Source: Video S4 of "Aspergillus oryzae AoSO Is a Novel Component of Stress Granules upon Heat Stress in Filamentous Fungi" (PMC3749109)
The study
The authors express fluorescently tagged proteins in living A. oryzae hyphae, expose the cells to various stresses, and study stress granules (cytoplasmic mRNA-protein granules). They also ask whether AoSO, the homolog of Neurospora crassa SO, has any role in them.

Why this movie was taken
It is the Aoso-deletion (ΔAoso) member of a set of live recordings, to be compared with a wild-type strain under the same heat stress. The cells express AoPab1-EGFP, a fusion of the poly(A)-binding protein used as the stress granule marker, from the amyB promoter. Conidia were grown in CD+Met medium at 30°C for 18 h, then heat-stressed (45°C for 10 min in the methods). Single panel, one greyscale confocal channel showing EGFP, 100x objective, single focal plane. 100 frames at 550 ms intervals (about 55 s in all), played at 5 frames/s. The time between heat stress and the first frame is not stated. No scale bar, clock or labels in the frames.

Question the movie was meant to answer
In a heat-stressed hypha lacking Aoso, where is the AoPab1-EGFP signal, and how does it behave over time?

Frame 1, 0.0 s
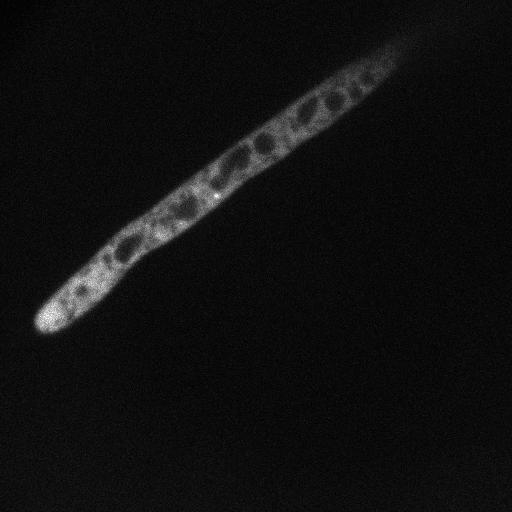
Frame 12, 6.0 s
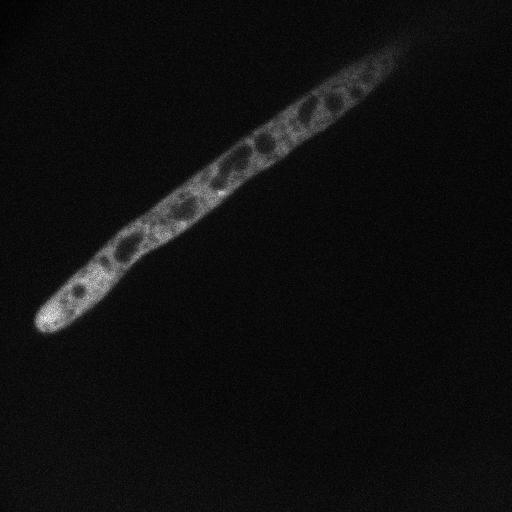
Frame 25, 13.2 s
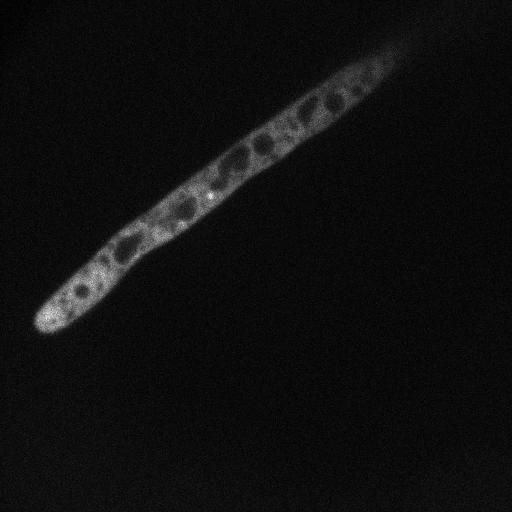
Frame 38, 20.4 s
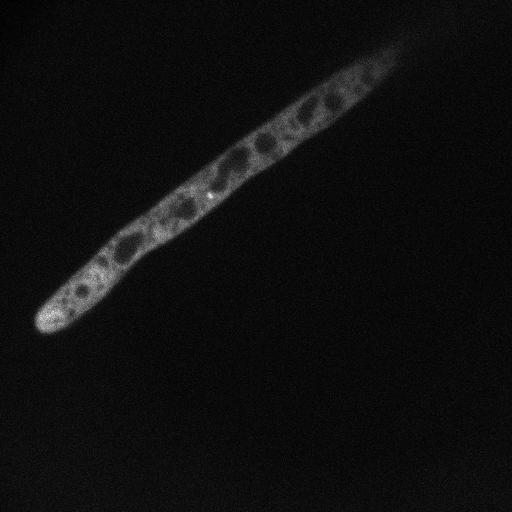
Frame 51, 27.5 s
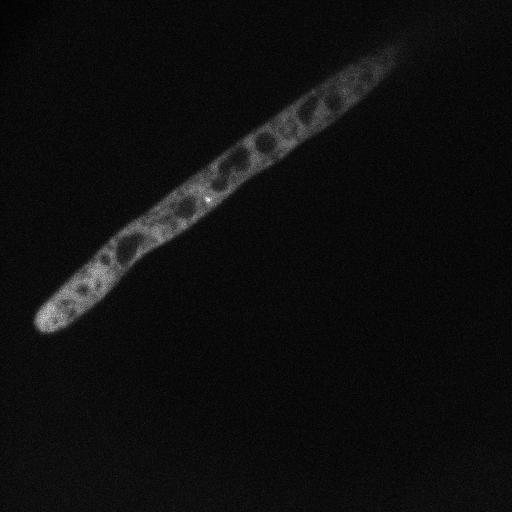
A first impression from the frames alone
Heated hypha without AoSO keeps a diffuse, graded AoPab1 cap but no compact tip granule. The frames show AoPab1 brightest at the apex throughout, as a smooth excess without a sharp focus, while the only clear granule lies about six hyphal widths back. By the notes, the paper's wild-type recording has a compact tip focus. AoSO may be needed to condense or hold material that still reaches the tip, so loss would separate apical enrichment from apical condensation. One cell in one plane cannot show this: the tip granule could lie out of plane, or the cap could just be organelle-poor cytoplasm.

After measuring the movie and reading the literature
Mutant fungal tip bright, its granule lies elsewhere
In the one filmed heated fungal cell lacking AoSO, the tip is modestly brighter than the rest and shows no granule in the imaged plane, but the paper shows that about 88% of such mutant cells still form granules, usually near the tip, so the movie does not show that AoSO is needed to condense them.

What could not be tested comes first: there is one deletion movie, one cell, one focal plane and no free-EGFP reference. The claim kept is narrow.

In that cell AoPab1 is brightest at the apex throughout (169 against 118 at 1.5-3 widths at the start, 125 against 78 at the end), while the only clear granule lies about six widths back, the brightest spot there in 97 of 100 frames. The same test finds the tip granule in 100 of 100 frames of heated wild type and 32 of 32 of Video S1. A synthetic granule of the real one's brightness would have been found in every frame, but half-strength or blurred ones often would not. The tip edge is slightly softer than the shank, so an out-of-plane tip granule remains possible.

The cap is a plateau ending at organelles, not a smooth gradient. Part of its contrast is vacuoles diluting the signal behind. Not all of it: at the 90th-97th percentiles the tip is still 1.17-1.24 times the zone behind, against 0.99-1.06 in heated wild type. Another reference gives 1.08-1.22. A vacated wild-type tip in Video S2 is not bright, under a different stress. So a modest real excess is possible, and this speaks against plain organelle-poor cytoplasm as the full cause.

The proposed meaning, that AoSO is needed to condense or hold apical AoPab1, does not survive the source paper. Its pictured deletion cell has a compact granule near the tip. Granules form in 87.7% of deletion hyphae against 100% in wild type, with no obvious size change. The median of 260 deletion measurements is about 2 micrometres from the tip, with a sparse far tail where this granule probably belongs (inferred). The authors say this movie shows a small portion of hyphae. These are images and counts, not full-depth stacks, and no complemented strain was available in what I read.

A bright granule-free apex also occurs with AoSO present, after heat plus cycloheximide, in both pictured channels. Free EGFP after heat fills the apex by eye. These favour a common cytoplasmic cause, though neither is quantified.

All figures and supplementary figures were viewed. The nearest paper is the source, which reports and plots the displaced granule. Only the diffuse excess is unreported. Its cause, and any link to AoSO, are untested.

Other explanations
1. AoSO is needed to condense or hold apical AoPab1 (first reader). About 3% as stated. FOR: 1 cell with a cap and no in-plane tip focus. AGAINST: the Fig 5A cell, 87.7% formation, unchanged size, near-tip median of 260 measurements; this very cell holds a compact granule. Weaker form, AoSO modestly aids formation and placement, is the paper's own conclusion.
2. A tip granule out of plane or too faint. About 12-15%. FOR: single plane; blurred or half-strength granules are often missed; slightly softer tip edge. AGAINST: no transient focus in 55 s.
3. Real diffuse AoPab1 excess at the apex when no tip granule takes it up. About 30% as a cause of the cap, about 10% that it depends on AoSO. FOR: ratio 1.17-1.24 at the bright percentiles, above S3 and S1. AGAINST: one cell; similar look in wild type with cycloheximide; S2's vacated tip is not bright; amyB mRNA is lower at the apex, though that is one mRNA.
4. Focus, bleaching, saturation or display scaling as cause of the cap. About 10%, mainly focus or tilt along the hypha. AGAINST bleaching and saturation: the ratio persists, few saturated pixels.

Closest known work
PMC3749109 (source, opened) is nearest: same mutant, marker and heat; reports fewer and more distant granules, confined movement in a small portion of hyphae. Left as new: only the unmeasured diffuse apical excess in one cell. 
PMC7536267 (opened at keywords): A. oryzae amyB mRNA is subapical rather than apical; no stress-granule hits. 
PMC5133812 (opened at keywords): A. fumigatus pab1 deletion; hits were references only. 
PMC10023807 (opened at keywords): A. oryzae septal plugging screen; cites AoSO at septa; no stress-granule hits. 
PMC12668231 (not opened, abstract only): yeast mRNPs condense often without visible granules. 
Six searches found nothing closer.

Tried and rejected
Bleaching and saturation as the source of the cap: rejected. Organelle dilution as the whole explanation: not sustained, since 1.17-1.24 remains at bright percentiles. My normalised spot z-scores: dropped, they did not land on the real granule; replaced by absolute DoG. The a check plateau ratios: replaced by a check, because the mask also removed tip edge pixels. Equal edge sharpness as proof against defocus: dropped, the tip edge is slightly softer. S2 after its granule leaves: tip not bright, but a different stress.

